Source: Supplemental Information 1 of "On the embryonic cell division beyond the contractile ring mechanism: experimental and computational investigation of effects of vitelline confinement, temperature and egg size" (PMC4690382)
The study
The authors combine time-lapse imaging of large eggs from two species, the acorn worm Saccoglossus kowalevskii and the frog Xenopus laevis, with a finite element model of a dividing cell. They ask how the surrounding vitelline membrane, temperature and egg size bear on the mechanics and shape of the first embryonic division.

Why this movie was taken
It is the raw Xenopus laevis time-lapse, at 26 °C. Many early embryos lie in one field, with their vitelline membranes not artificially removed. There is a single panel and no fluorescent marker is described; the colours are those of a camera image. The paper describes a camera on a dissection microscope (10×, 4 frames per second) for its acorn worm imaging; whether the same settings apply here is not stated. There is no clock or scale bar in the supplied frames; the paper gives the egg size as about 1200 µm.

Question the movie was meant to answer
How do the shape and outer outline of each egg change over the course of the first embryonic division?

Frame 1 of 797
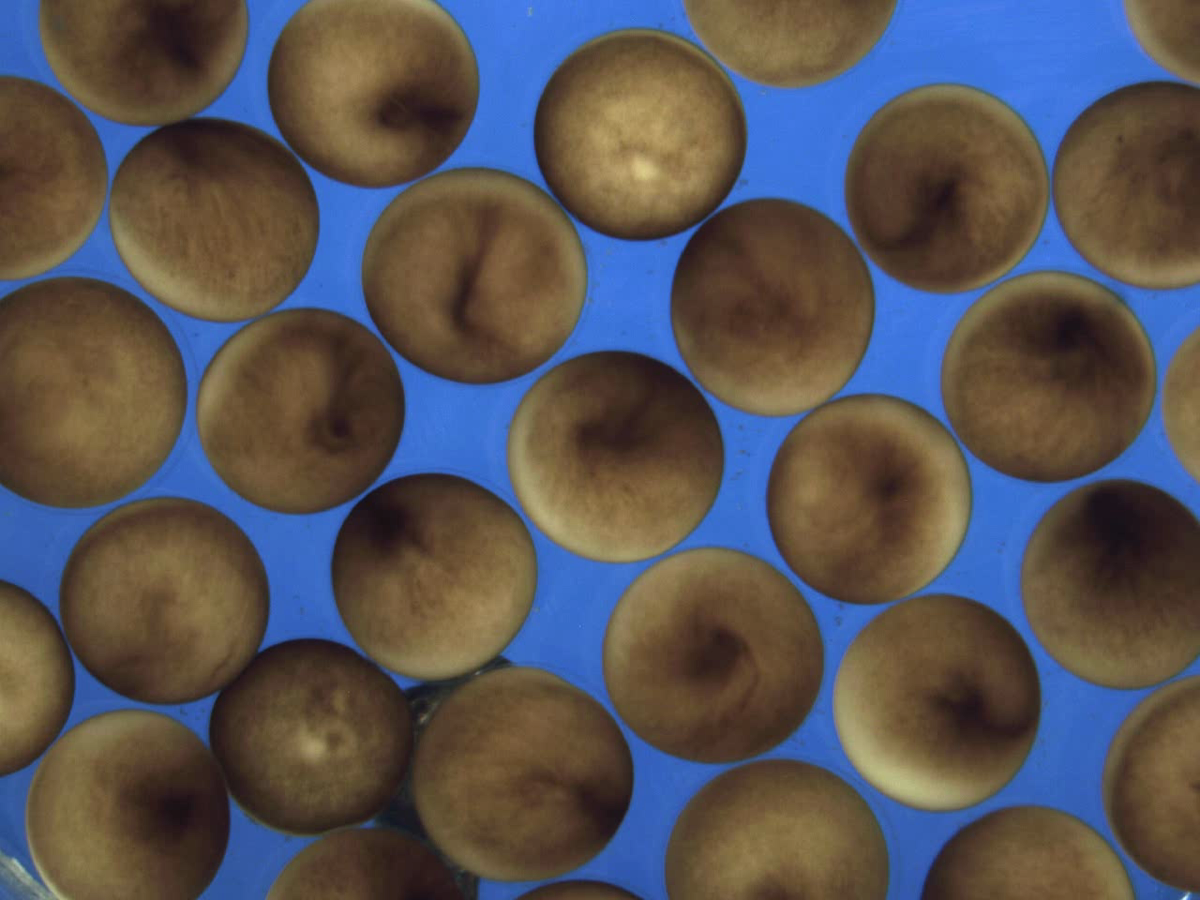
Each sphere is a single Xenopus egg about 1.2 mm across, with pigment granules concentrated in the cortex of its animal half and dense yolk in its vegetal half. After fertilisation the vitelline envelope lifts off, letting the egg turn its lighter animal side upward, and most eggs here do show their brown animal surface. In this species, the mitotic apparatus is known to specify a furrow that starts near the animal pole. An actomyosin band and inserted new membrane then carry it slowly through the yolk. The experiment asks how far each egg changes its outline as it divides inside an envelope that may limit elongation.

At this moment the eggs are nearly circular and no outline is notched, so none has visibly cleaved. Many have gathered cortical pigment into an off-centre dark patch, often with a curved or radial trail. These are probably sperm entry sites and the cortical flows around them, though I cannot see sperm or asters. One egg carries a straight dark streak across its surface, which could be pigment drawn together ahead of a furrow or simply a longer trail. Two mottled eggs instead have a pale central spot, resembling the maturation spot of an unfertilised egg, so they may not divide.

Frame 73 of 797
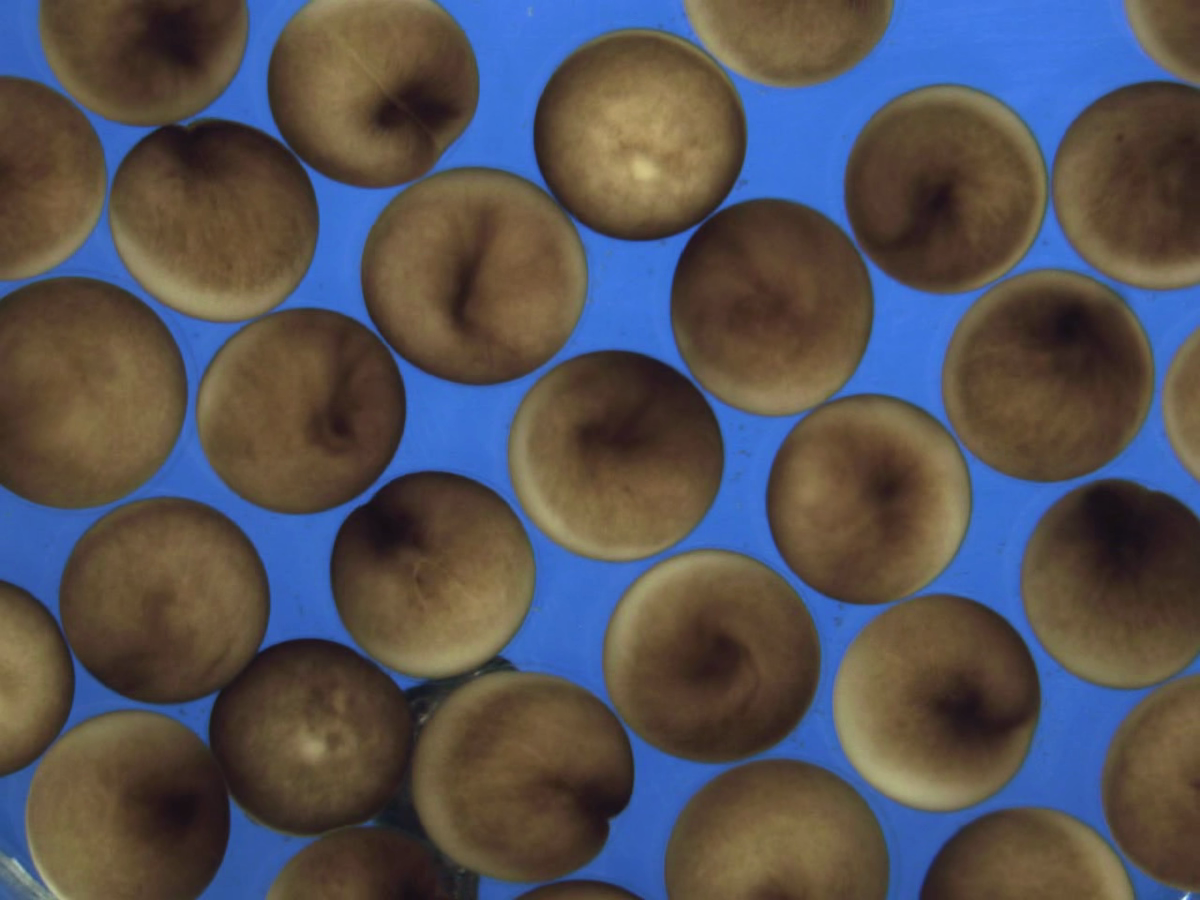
Several eggs have begun first cleavage, and each furrow indents the egg from one side. The most advanced, beside the dark mottled egg, first dents its margin next to its dark patch and then deepens this into a clear cleft while the opposite margin stays round. At least three others later gain shallower notches, so the eggs are not strictly synchronous. Another draws a fine, straight line across its surface through its dark patch and flattens slightly where the line meets the margin, probably a young furrow seen face-on. Underneath, a cortical actomyosin band is presumably contracting locally before the furrow spreads around the yolk.

Because notches form beside dark patches, I should soften my sperm-entry reading: some patches may be pigment gathered where the furrow starts. Marginal notches also suggest some animal poles are tilted sideways. The streaked egg and both mottled eggs remain uncleaved, so the streak is not yet shown to be a furrow. No egg has elongated obviously.

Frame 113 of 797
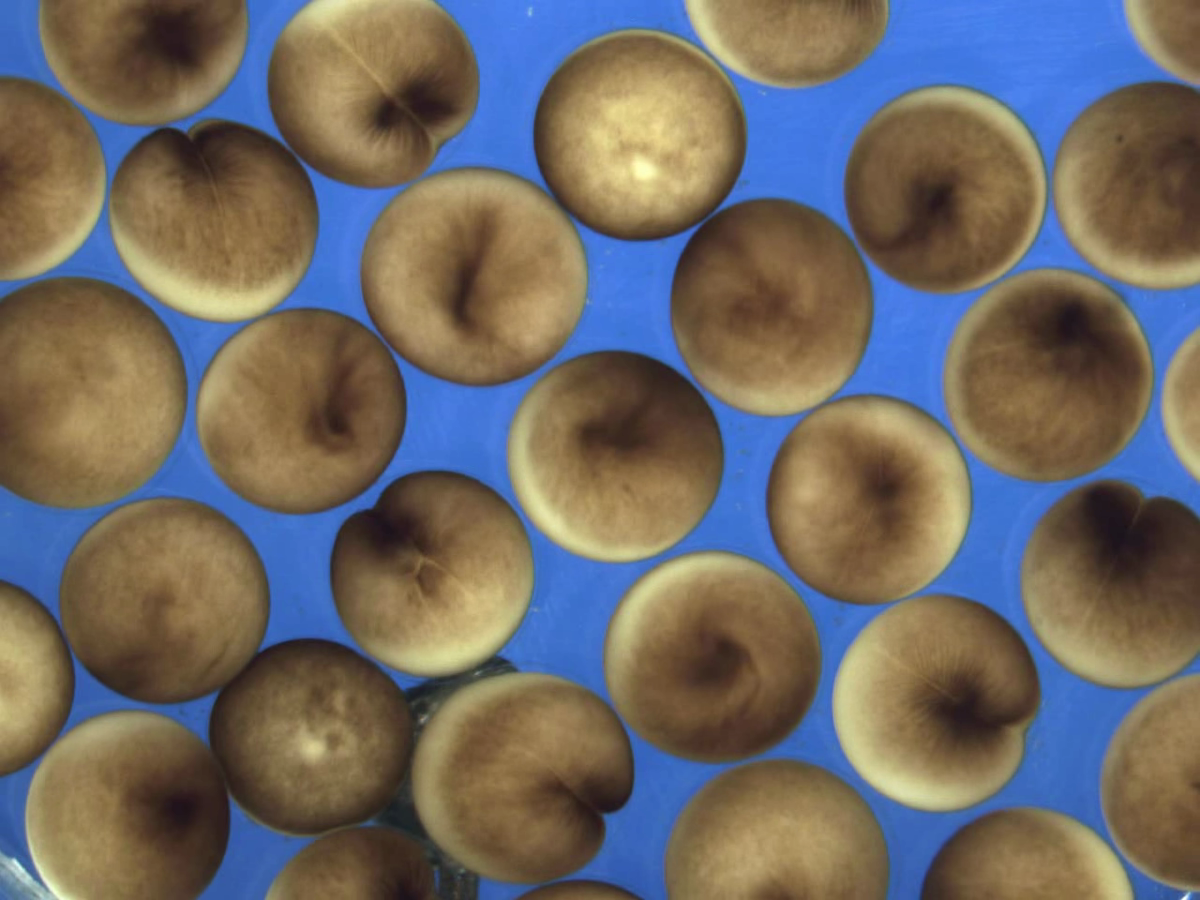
The cleaving eggs are now driving their furrows inward, still from one side. The egg beside the dark mottled one deepens its cleft, and the egg near the opposite edge of the field turns a slight dent into a sharp notch between two rounded, pigmented shoulders. The egg with the fine line now indents exactly where that line meets its margin, which supports the line as the furrow's path. Its paleness might be thinly pigmented surface, though brighter illumination also makes it clearer.

Fine creases fan out around several notches and dark patches. In Xenopus, such folds are known to form as the contracting furrow cortex pulls in neighbouring surface, so an actomyosin band is probably under tension here. The pale line on another notched egg is forked, so its furrow may be irregular.

Outside the notches, outlines stay nearly circular, so early ingression reshapes the egg locally, without obvious elongation. The streaked, swirled and mottled eggs are unchanged; the streak, still without a notch, looks less like a furrow.

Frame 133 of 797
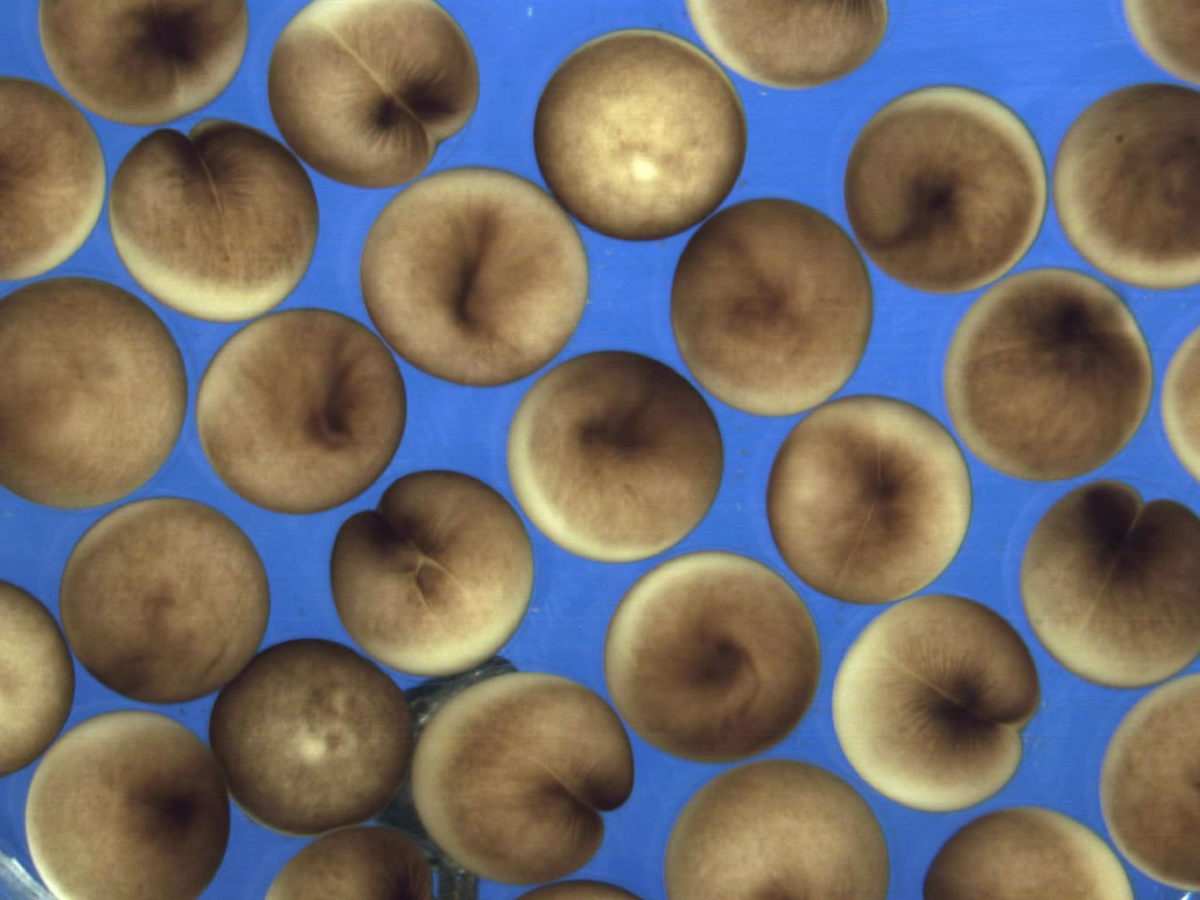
The furrows are now mainly lengthening across the egg surface. In the notched egg near the lower edge of the field, a pale line now runs from the dark patch well past the notch toward the far side. Fine lines also become clearer ahead of the clefts in the egg beside the dark mottled one and in other notched eggs. Another egg, still round, gains a thin line through its central dark patch, probably a newly starting furrow. Slightly crisper contrast may exaggerate how far these lines have grown.

In Xenopus, furrow tips are known to advance as microtubules from the two asters meet beneath the cortex and recruit new actomyosin ahead of the older, contracting part. That would explain why a line can appear before any dent.

The notches deepen little, creases still radiate from several, and outlines barely change. The streaked egg's broad, dark band remains unlike these thin lines, and the mottled eggs remain uncleaved.

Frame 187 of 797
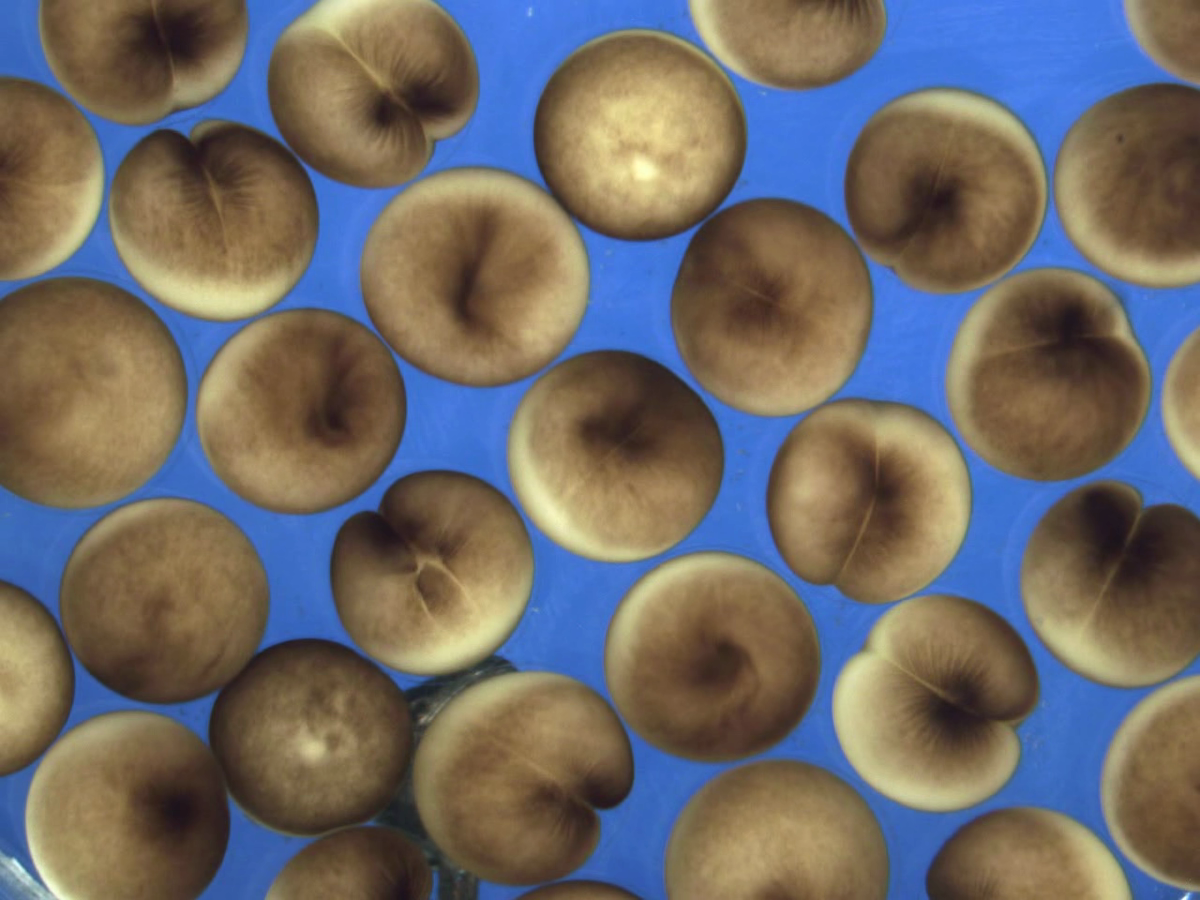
Furrows that began as surface lines are now contracting enough to indent the egg margin. The egg with the thin line through its central dark patch shows this best: the line lengthens both ways, dents one margin, then the opposite one, leaving two shallow lobes. Its furrow probably started near an animal pole facing us, so both advancing ends come into profile. In the one-sided eggs the pole is probably tilted toward the notch. One of these now dents its far margin too, as its furrow tip gets there, presumably by recruiting fresh actomyosin into more vegetal cortex.

New eggs are joining: one with a curved pigment trail notches its margin, another notches beside its dark patch, and a third draws a fine line without a dent. A curved trail therefore does not rule out cleavage, though the straight-streaked and mottled eggs remain uncleaved. The forked furrow persists and sharpens, so it is a real irregularity. Outlines become locally bilobed, but there is still no marked elongation.

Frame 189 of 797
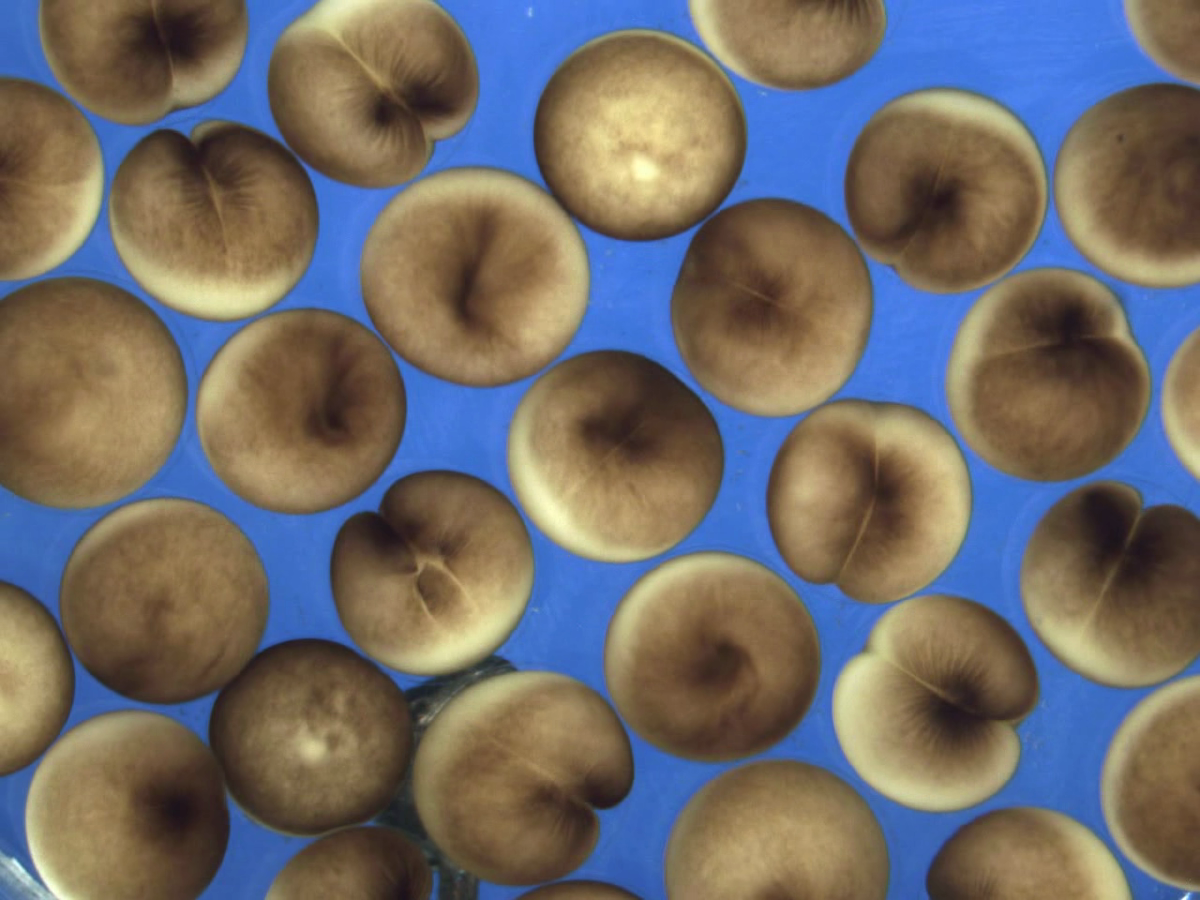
The egg that had seemed to carry only a fine line, next to the pale mottled one, is already contracting along its furrow. The line through its dark patch stays crisp, and the nearest margin, where the line points, is already slightly flattened and now sinks inward by about another one percent of the egg's radius. No neighbour touches that stretch, so contact is unlikely to explain it. The change is small and still short of a sharp notch. It repeats the line-then-dent order seen in the other eggs, as expected if new actomyosin is recruited at the furrow tip and then tightens.

The neighbouring egg with a broad dark patch carries a very faint line through it, possibly another furrow just starting, though its outline is still round. Clefts already formed, including the forked one, do not visibly deepen, and the mottled and straight-streaked eggs stay uncleaved. Ingression is therefore slow relative to this brief interval, and no egg elongates.

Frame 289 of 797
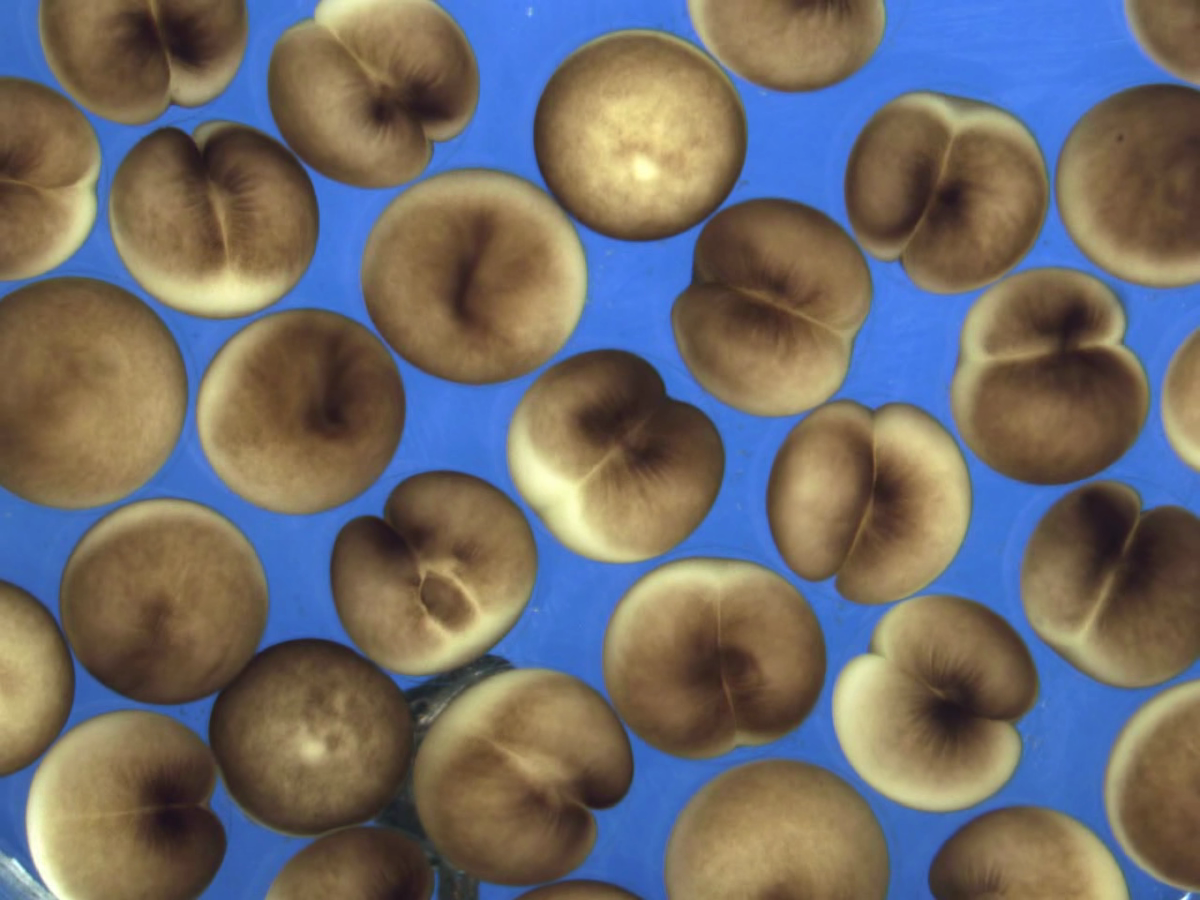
A second wave of eggs is now cleaving, and their furrows run from pole-side pigment out to the far margin. The egg next to the pale mottled one turns its flattened corner into a notch and then dents its opposite margin, so that small change was real furrowing. Its neighbour with the broad dark patch follows: its faint line lengthens into the pale yolk side, one margin notches deeply, and the far margin dents later. Another egg, touching the dark mottled one, notches beside its dark patch while a pale line and a fan of creases spread across it. The swirled egg, which I had grouped with the unchanged ones, draws a line and dents both ends; it widens about 3% across the furrow and shortens about 5% along it, a mild elongation.

Presumably actomyosin assembles at the advancing tips while older segments keep tightening. The pale lines also broaden in several older furrows, probably as unpigmented new membrane is inserted, though stretched cortex would look similar. The forked furrow still encloses an island of pigmented surface. The deepest one-sided clefts barely change, and the streaked and mottled eggs remain uncleaved.

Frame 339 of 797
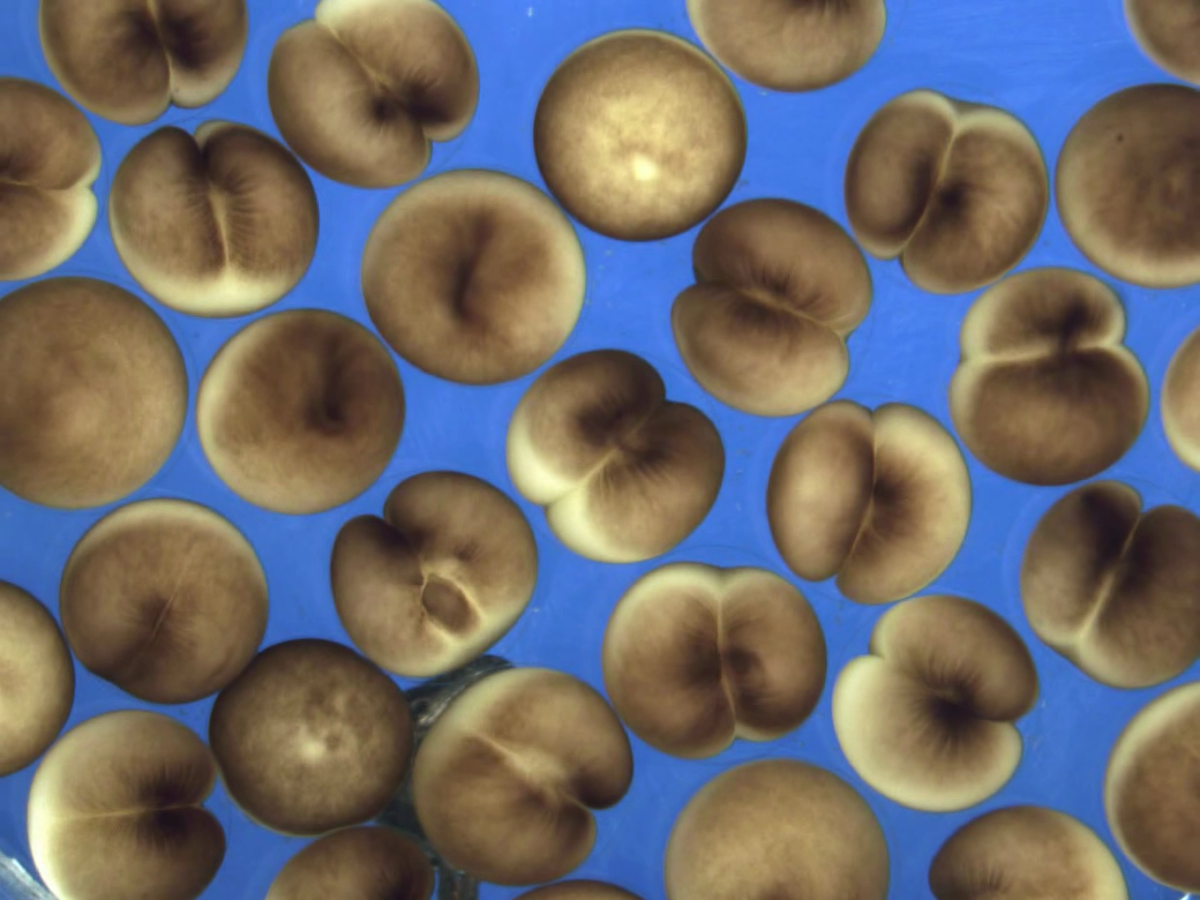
Cleavage is still spreading through the batch, while older furrows push into yolk-rich cortex. A latecomer, on the dark mottled egg's other flank, first draws a short pale line through its dark patch. The line then lengthens both ways, fine creases gather around it, and the nearest margin flattens into a shallow corner where the line points. That repeats the line-then-dent order, consistent with cortical actomyosin being recruited first and then tightening.

The central egg's furrow has now reached its pale vegetal margin and cuts a distinct notch there, so contraction extends well beyond the pigmented cap. The swirled egg deepens its far dent into a clear cleft, and its line widens into a pale band, probably from exposed or newly inserted unpigmented membrane.

Beside the pale mottled egg, a faint thin arc stays outside the deepening far notch without following it inward. This is probably the vitelline envelope, left behind while the cell surface pulls away. Mature clefts change little, presumably because remaining progress lies inside the yolk or on the hidden side. The lobes become clearer without marked elongation, and the streaked and mottled eggs remain uncleaved.

